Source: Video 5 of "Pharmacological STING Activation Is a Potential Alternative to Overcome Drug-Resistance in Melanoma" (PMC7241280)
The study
The authors treat cultured human melanoma cells with diABZI, a small-molecule agonist of the innate immune protein STING, alone or with the BRAF inhibitors dabrafenib or vemurafenib, and examine NRF2 (a regulator of antioxidant responses) and cell behaviour.

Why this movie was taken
It is one of six conditions (untreated, each drug alone, and diABZI with each inhibitor). C32 cells, which carry a BRAF V600E mutation, were seeded in a chamber slide and treated a day later, here with dabrafenib (0.6 nM) plus diABZI (21 nM). Single greyscale transmitted-light-type panel; no fluorescent marker is described. CellVoyager CV1000, 10X. The methods state imaging every 20 min over 24 h; there is no clock or scale bar, and the number of distinct frames (about 87) does not exactly match that schedule.

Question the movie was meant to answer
How do the number, shape and behaviour of the cells change, if at all, over about a day in the two drugs together?

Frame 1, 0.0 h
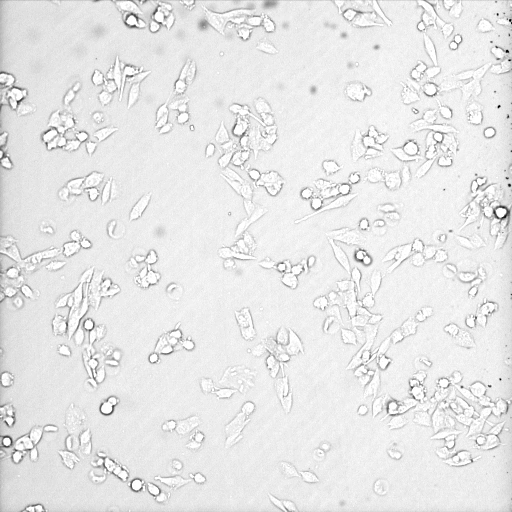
These C32 melanoma cells carry BRAF V600E, a kinase that signals without growth-factor input and drives MEK and ERK, sustaining proliferation and influencing adhesion and shape. Dabrafenib blocks the mutant kinase, which in other BRAF V600E lines brings an initial G1 arrest followed by death that varies by line and dose [PMC3701070]; 0.6 nM is low, so inhibition may be only partial. diABZI activates STING at the ER, and trafficking STING can engage TBK1, IRF3 and NF-κB to induce interferons and cytokines, though STING signalling is impaired in many human melanomas [PMC10033671]. The movie asks whether both drugs together change growth, shape or survival over about a day.

At the start the culture is subconfluent and mostly attached: spindle-shaped and polygonal cells have spread on the substrate and gather in chains and islands, leaving ample open space to migrate or divide into. Among them sit many rounded, refractile cells, some paired; these could be mitotic, just divided, loosely attached or dying, and one frame cannot separate these. About 30 stand out here, against about five in the untreated and dabrafenib-only fields, so this well starts with poorer attachment, from uneven seeding or handling or from an early drug effect. A few pale, swollen cells with a crescent of condensed contents look like dying cells with ballooned membranes; similar ones lie in the dabrafenib-only field, so these are probably background death.

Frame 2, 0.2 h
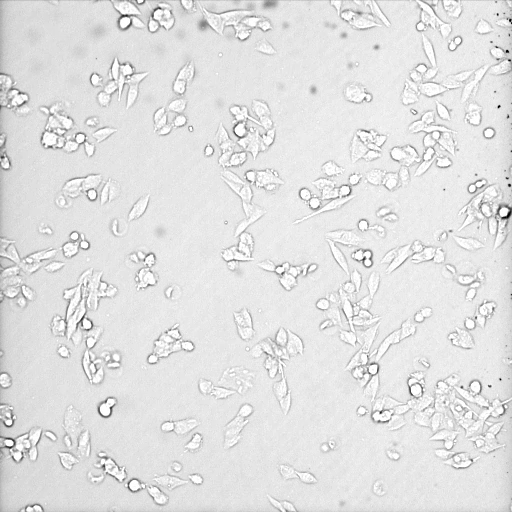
The attached cells are actively remodelling their adhesions and cortex, so rounding and spreading run in both directions with no net shift in the population. In the upper right group, a round cell has apparently flattened into a spindle, and several rounded cells at the end of a nearby chain now look broader and more angular. Meanwhile, a polygonal cell in the dense lower right island has become a smooth, refractile sphere. Releasing focal adhesions and raising actomyosin tension could produce that rounding within minutes, but whether this is mitotic entry or detachment depends on whether the cell divides and respreads.

One dark-edged rounded pair now appears as three bodies; division, fragmentation or a neighbour moving into view could all explain this. The pale, ballooned cells persist without a visible increase, consistent with earlier death. This early reversible turnover is probably ordinary motility and post-seeding spreading, and cannot be assigned to either drug.

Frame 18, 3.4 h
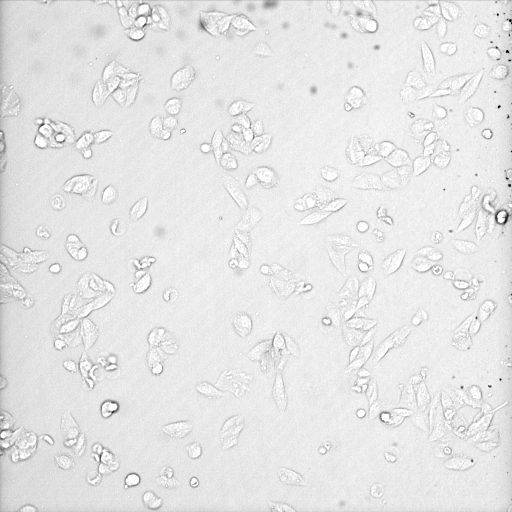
The melanoma cells are now spreading in earnest, and this is the first net shift in the population: rounded cells and thin, spiky spindles become broad, flat and smooth-edged, and loose clusters tighten into cohesive islands. Most of it happens between about 0.8 and 2.4 h, when distinctly refractile round cells fall from nearly 30 to about 10; after that it slows. Near the centre right, two refractile cells flatten into their group, and a dark-edged sphere beside the dense lower right island elongates and spreads between about 1.2 and 2.0 h. The dark-edged trio settles into two closely apposed bodies that lose their dark edges by 3.4 h, which gives no support for division. Slight defocus may soften edges but cannot explain the changed outlines.

Integrin adhesions and branched actin at the margins probably drive this, with cell–cell adhesion drawing neighbours together. Partial BRAF inhibition could help by altering ERK-dependent Rho signalling, but untreated cells also lose their spiky outlines over the same hours, and rounded cells spread in the diABZI-only and vemurafenib-only wells too. Recovery from handling is therefore the simpler explanation.

The ballooned cells persist, and a small granular body, probably a dead cell, drifts loose. There is no wave of death or clear growth in cell number.

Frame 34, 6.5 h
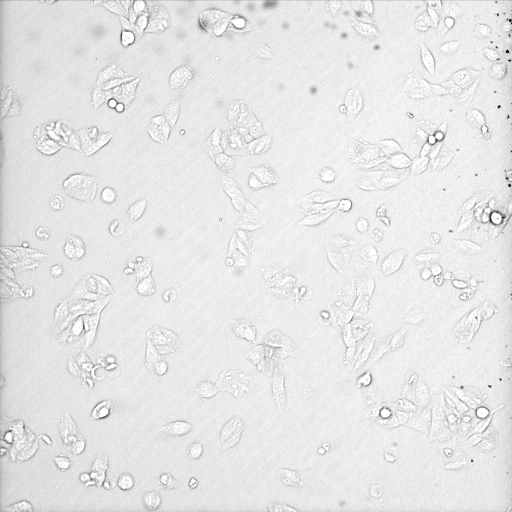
The melanoma cells are now clearly dividing. In the upper right group, an elongated cell rounds up by about 4.4 h, stays a smooth sphere past 5.6 h and is two small daughters by 6.0 h. A cell beside a granular body at centre right rounds and splits faster, by 5.0 h, and its daughters are already flattening. A third divides in the upper left island by 6.0 h. Mitotic CDK1 activity probably drives this adhesion loss and cortical stiffening. These cells had passed G1, so their divisions do not exclude a dabrafenib G1 block; only a later fall in mitoses would support one.

Rounding alone is still ambiguous: the sphere tipping a spindle cluster has stayed undivided since 4.0 h, and several newer spheres are unresolved. Most other cells keep flattening into islands, and a dark-edged rounded cell at lower left spreads into a spindle, so it was viable. One small round cell at upper right becomes lobed and granular, probably apoptotic, but there is no wave of death.

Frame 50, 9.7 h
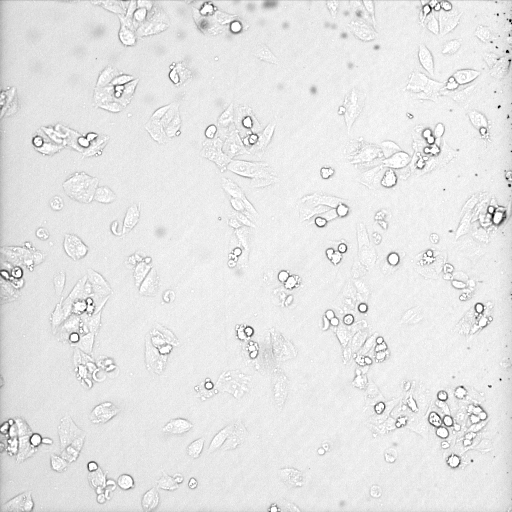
The melanoma cells are now entering a wave of death, reversing the earlier spreading. The first cells bleb in the dense lower right island at about 7.3–7.7 h, others in the upper left follow, and from about 8.3 h flat cells across the field retract, bleb violently and shrink into dark-edged bodies; distinct round bodies rise from about 11 at 7.9 h to about 35 at 9.5 h. At centre right, one flat cell blebs by 8.3 h and is a small sphere by 9.1 h; its neighbour then blebs by 9.5 h and is clustered lobes by 9.7 h. This rapid sequence fits apoptosis, in which caspase-cleaved ROCK1 drives the contraction and blebbing [PMC8087448], though no caspase marker confirms it.

Rounding alone is still not proof of death: the sphere in the dense lower right island splits by 7.1 h, and another cell divides by 8.7 h. But mitosis does not explain so much blebbing and lobing. Some cells are spared, staying flat or still spreading.

The delayed, clustered onset could reflect STING–IRF3 or NF-κB signalling reaching a death threshold, perhaps lowered by BRAF inhibition. Imaging stress alone is unlikely, because untreated, dabrafenib-only and diABZI-only cells show no such wave by 10 h, though this well also began with more rounded cells than the first two.

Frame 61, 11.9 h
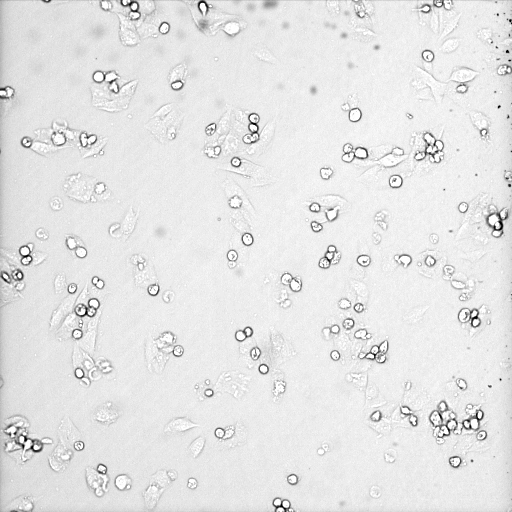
The melanoma cells keep dying one by one, and the blebbing described earlier now proves to be a passing stage. An elongated cell at centre right retracts and blebs by 10.1 h, is a smooth, refractile sphere by 10.7 h and has not respread by 11.9 h. A spindle at upper right blebs from about 10.7 h and is also a sphere by 11.9 h. Many lobed bodies from 9.7 h have smoothed the same way, probably because actomyosin contraction subsides as the dying cell condenses, although no marker confirms apoptosis. The reverse also occurs: an isolated, long-lasting sphere at centre right turns lobed by 11.5 h without a clear division.

New cells are blebbing at 11.9 h, so the wave continues. Flat survivors sit beside dying neighbours in the same islands, and a lower spindle still extends a protrusion. This staggered timing probably reflects cell-to-cell differences in death threshold, even under shared cytokines or drug. Cells are being lost from the spread population faster than division visibly replaces them.

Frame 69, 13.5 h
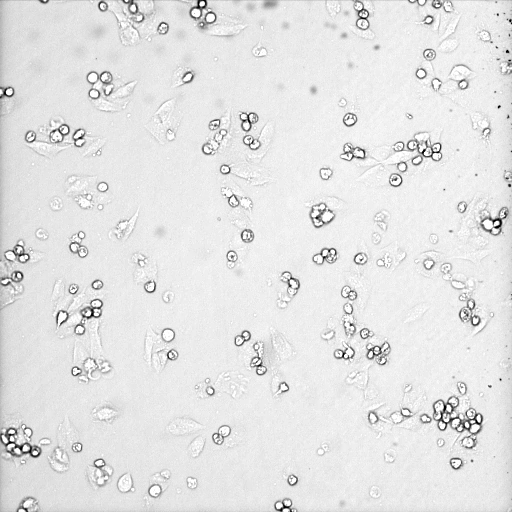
The melanoma cells are still dying in sequence, and single cells now show the full course. Near the dense lower right island, one flat cell starts blebbing by 12.1 h, retracts through 12.5–12.7 h and is a small dark-edged body by 13.3 h. A flat cell in the centre right column above the island runs the same course from 12.1 h, and another cell beside the island is blebbing at 13.5 h. In the lower left, a cell blebbing at 11.9 h is a smooth sphere by about 12.9 h. The collapse takes roughly an hour, fitting caspase-driven contraction followed by condensation, though that is inferred.

Not every rounded cell is lost. The large sphere near the lower left edge grows a tapered tip by 13.5 h, and an upper right spindle rounds by 12.9 h, then becomes angular again, neither visibly dividing. At centre right, a sphere abruptly loses refractility after 13.1 h, from either membrane rupture or respreading. Some rounding is therefore reversible, so earlier sphere-based impressions of death may be too high. Several flat cells remain spread, and I see no clear division.

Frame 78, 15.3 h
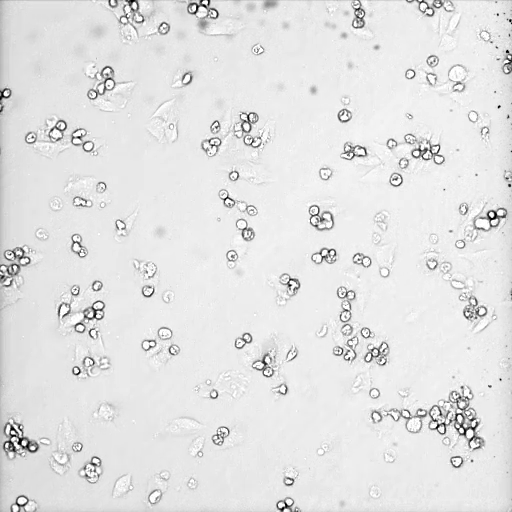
The melanoma cells keep leaving the spread population one at a time, so the death wave has not burned out. At centre right, a cell bordering a dark sphere blebs at 13.9–14.3 h and is itself a smooth sphere by 14.7 h. The resulting pair looks like daughters but comes from collapse beside a neighbour. Above the dense lower right island, another cell blebs at about 14.7 h and is a small sphere by 15.1 h, and several clusters that were lobed at 13.5 h have smoothed. In the upper left group, a bright sphere fades to a pale, granular body, probably because its membrane has failed, as in secondary necrosis.

Two cells round differently: the polygonal cell at upper right and one beside the lower right island become unusually large, smooth spheres, keeping much more volume than the shrinking bodies. Mitotic entry is plausible, meaning some cells may still be cycling, but neither has divided. Scattered flat cells remain attached, so sensitivity still varies.

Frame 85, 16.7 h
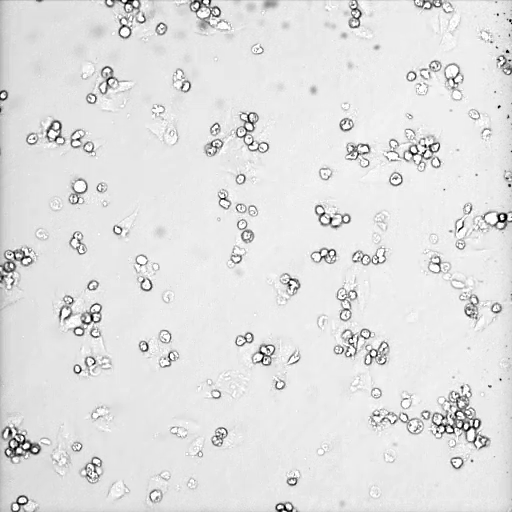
The melanoma cells are still dying in turn, and the wave is now reaching flat cells that had held out. Above the dense lower right island, one retracts from 15.5 h, blebs at 15.9 h and is a small sphere by 16.7 h. At centre right, another blebs by 15.9 h and ends as a lobed body against a neighbouring pair. In the upper left, one of two flat neighbours is lobed at 16.7 h while the other stays spread.

The mitotic reading of the large spheres from 15.3 h is weaker. Neither has clearly divided, and the one beside the lower right island has become darker-edged and granular. A flat cell at left also blebs from 15.5 h and becomes a similarly large, bright sphere by 16.3 h, so collapse can produce this form. Mitotic arrest remains possible without a DNA marker. With fewer spread cells and no clear divisions, loss still outpaces replacement. A dabrafenib G1 block is a weak explanation for the missing divisions, because cells given dabrafenib alone round up and split between about 11 and 14 h, as untreated cells do; death removing cells before mitosis is more likely.

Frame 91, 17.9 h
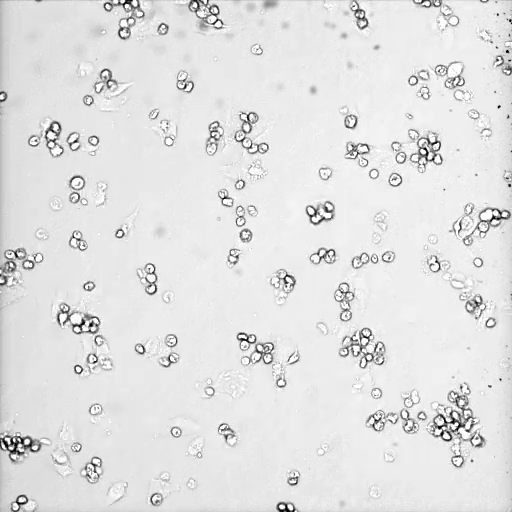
The death wave keeps consuming the remaining flat melanoma cells, including some that recently looked resistant. In the upper left pair, the neighbour still spread at 16.7 h blebs by 17.3 h and has retracted to a small sphere by 17.9 h; a second body from the same spread patch is still blebbing beside it, while the earlier-lobed partner has smoothed. At right, a thin flat cell blebs at 17.1 h and is a compact sphere by 17.7 h. The neighbour's staying spread was therefore a delay of about an hour, not lasting protection, perhaps because death signalling crosses threshold at different times.

The large spheres now diverge without clearly dividing. The one beside the lower right island becomes smaller and lobed by 17.9 h, fitting death, possibly after failed mitosis; the upper right one turns angular, from respreading or a softening cortex. At left, a small rounded body gives way at 17.9 h to a pale, ragged and larger patch, either because its membrane has failed or because a thin cell beneath it has begun to retract.

Flat cells persist at lower left, and very thin ones elsewhere are easily missed, but loss still exceeds visible replacement.

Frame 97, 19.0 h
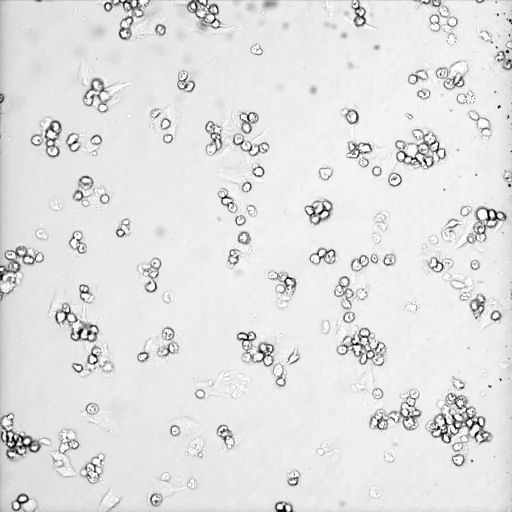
The melanoma cells are still dying in turn, and some victims now come from a very thin, well-spread population that was hard to see. At centre right, a nearly invisible flat cell beside a small rounded cluster is blebbing by 18.6 h and is a compact, knobbly body by 19.0 h. A second appears in seemingly open space as it retracts at about 18.6 h and is lobed by 19.0 h. Retraction thickens these cells, so they refract more light. The ragged patch at left follows suit: it stretches and knobs at about 18.4 h and is a dark-edged sphere by 19.0 h, which favours a thin cell collapsing there over a ruptured one. In the upper left, the second body of the former spread patch has also smoothed to a sphere.

The cell already blebbing near the centre at 17.9 h is now a smooth sphere, and a lower left cell has begun blebbing. The large oval cell at far right becomes angular without blebbing, so it may be migrating or losing adhesion. Other thin cells remain spread, and I see no clear division. The continuing asynchrony fits variable death thresholds, but the drug responsible remains unresolved.

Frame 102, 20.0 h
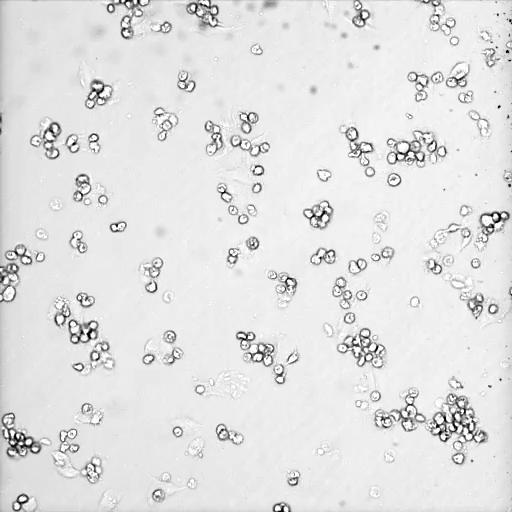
The melanoma cells are still dying in turn, and attached spindles keep collapsing. In the upper left group, the spindle flanking the rounded cluster retracts and blebs by 19.6 h and is a compact, lobed body by 20.0 h, while its partner stays spread. At left, a flat cell begins blebbing by 19.6 h, as does another at lower left, so execution is still starting in new cells.

Cells caught blebbing at 19.0 h now complete the course: the knobbly body at centre right, a blebbing neighbour in a nearby chain and one at upper right are smooth spheres. This supports blebbing as a transient contractile phase of probable apoptosis.

Some cells remain mechanically active. The large oval cell at upper right becomes pointed, and a cell in the right-hand group draws out into a thin spindle without blebbing, suggesting working adhesions and cytoskeleton. I see no clear division, so survival here means persistence rather than regrowth.

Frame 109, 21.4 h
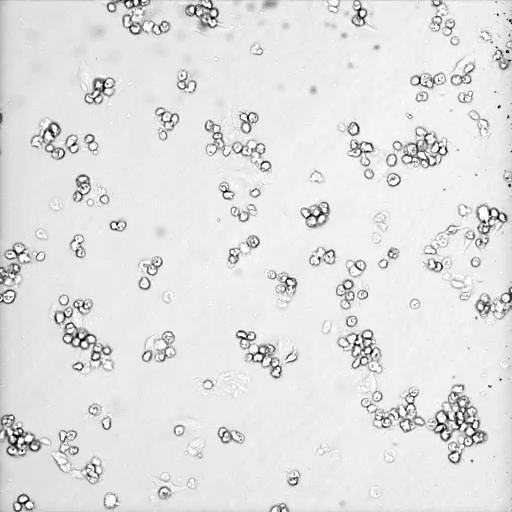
The melanoma cells are still dying in turn late in the recording, and the remaining spread cells keep supplying new victims. Beside the thin chain at right, a nearly invisible flat cell blebs from about 20.6 h and is a compact body by 21.4 h. A flat cell beside the rounded cluster near the right edge is a lobed mass by 21.4 h, and the isolated flat cell at the lower left edge has become a knobbly sphere. The cell blebbing at left at 20.0 h now looks smooth and compact, repeating the sequence of retraction, blebbing and condensation that fits apoptosis.

Some cells still hold their adhesions: the spindle's partner in the upper left group, the elongated cells at lower left and a thin spindle in the right-hand group stay spread. The large oval cell at upper right becomes paler and less refractile, so it may be flattening, though membrane failure is possible. No division is clear. Death is therefore continuing without visible replacement, but this movie alone cannot apportion it between diABZI, dabrafenib and culture stress.

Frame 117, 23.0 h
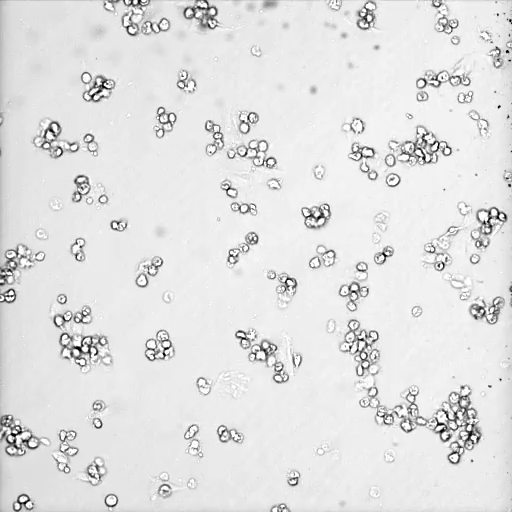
The melanoma cells are still dying in turn at about a day, and the holdouts now include cells earlier singled out as spread survivors. The spindle's flat partner in the upper left group has collapsed to a sphere. In a small cluster below and left of centre, a fan-shaped cell stays spread through 22.2 h, turns lobed by 22.4 h and is compact by 23.0 h. The elongated cells at lower left have partly retracted, while the knobbly sphere at the lower edge has smoothed, fitting contraction followed by condensation.

Rounded cells in the left island draw together from about 22.4 h, probably pulled passively by contracting thin cells beneath, so tighter clustering here does not mean growth. Near the centre, a sphere shifts and loses refractility, through either membrane failure or respreading.

A thin spindle at right and a stretched cell beside the lower central cluster remain attached. I see no clear division: loss outpaces replacement, but assigning the cause needs the other five conditions.

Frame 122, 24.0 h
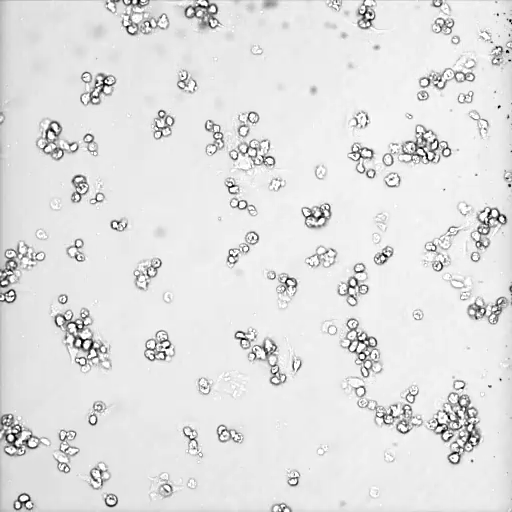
The melanoma cells are still dying in turn as the recording reaches about a day, and execution is starting from two shapes. In the central group, a thin cell spread beneath rounded neighbours retracts from about 23.4–23.6 h and is a bright, ruffled body by 24.0 h, while a pale angular cell just below it turns lobed. Left of centre, a smooth sphere at the end of a small cluster becomes ragged by 23.4 h and lobed by 24.0 h. Rounding can therefore precede blebbing as well as follow it, so a smooth sphere is not necessarily the end stage of probable apoptosis.

The two parts of the left island merge by about 23.6 h without clear division, and a taut, thin edge now shows along its flank, supporting the earlier guess that underlying cells pull the rounded ones together.

The stretched cell beside the lower central cluster and a few thin cells persist. Spread cells have largely given way to rounded clusters. At the same age the untreated and dabrafenib-only fields are still mostly spread, and diABZI-only cells have only partly rounded, so neither dabrafenib nor culture alone reproduces this collapse. Vemurafenib alone, however, gives a similar one, and single fields that differed at the start cannot prove cooperation.

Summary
C32 melanoma cells depend on mutant BRAF for ERK-driven growth. Dabrafenib blocks that kinase, while diABZI activates STING, which can induce interferon and inflammatory signalling. None of these signals is visible here, so the movie reports only cell shape and behaviour.

From 0 to 3.4 h the cells flattened and tightened into islands, as attachment strengthened. Several rounded and divided between about 4 and 9 h, so the cell cycle was not immediately stopped. From about 7.3 h, and across the field from 8.3 h, flat cells began to retract, bleb and condense into refractile spheres, usually within about an hour. This fits caspase-driven apoptosis, although no marker confirms it. Collapse was fastest between about 9 and 13 h, then continued one cell at a time to 24 h, taking even cells that had outlasted their neighbours. Thin cells spread beneath others probably pulled rounded ones together as they contracted. By the end, mostly rounded clusters remained, with a few attached cells and no clear late division.

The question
The movie answers the descriptive question clearly for shape and behaviour. Distinct round bodies stayed near 10 from 2.4 to 7.9 h, then rose to about 85 at 11 h, 120 at 14 h and 180 or more after 20 h, while spread cells dwindled.

It answers the number question only partly. Those counts are approximate, merge dying with any mitotic cells and miss some in clusters; thin cells are easily missed, and viability is not marked. Loss of spread cells outpaced visible replacement.

The companion movies narrow the cause. Untreated and dabrafenib-only cells stayed mostly spread and kept dividing, with about 30 round bodies each at the end. diABZI-only cells rounded late and partly, though that field is sparser and fainter. Collapse this early and extensive therefore appears with neither drug alone, which is consistent with cooperation. But each condition is one field; this well began with more rounded cells than the untreated or dabrafenib-only ones; vemurafenib alone gave a similar wave; and vemurafenib plus diABZI was largely rounded from the first frame. Replicates with matched starting cultures are needed.

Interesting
1. Death began after hours of spreading and division, then stayed asynchronous, even between neighbours. Induced cytokines or depletion of survival proteins could set this delay; STING activation kills some cell types but not others [PMC6286756]. The timing is clear; the mechanism is a guess. Caspase and IRF3 or NF-κB reporters, with STING knockout or TNF and interferon-receptor blockade, would test it.

2. Most collapsed cells stayed refractile for hours and only a few faded, while some spheres respread or blebbed later. Many may be dying with intact membranes, or merely detached and still alive; in a neuronal line, stressed cells can recover even from profound blebbing [PMC10329692]. I am confident of the persistence, not of their fate. Annexin V with a membrane-impermeant dye, followed by drug washout, would separate these.

3. Clear divisions disappeared after about 9 h, and several unusually large spheres never visibly divided. Untreated and dabrafenib-only cells divided freely after 11 h and at least one diABZI-only cell divided at about 20 h, so dabrafenib's G1 block alone is an unlikely cause. Death before mitosis, failed mitosis or a joint arrest remain possible; confidence is moderate at best because rounded cells hide divisions. FUCCI and histone reporters, tracked across all six conditions, would distinguish them.

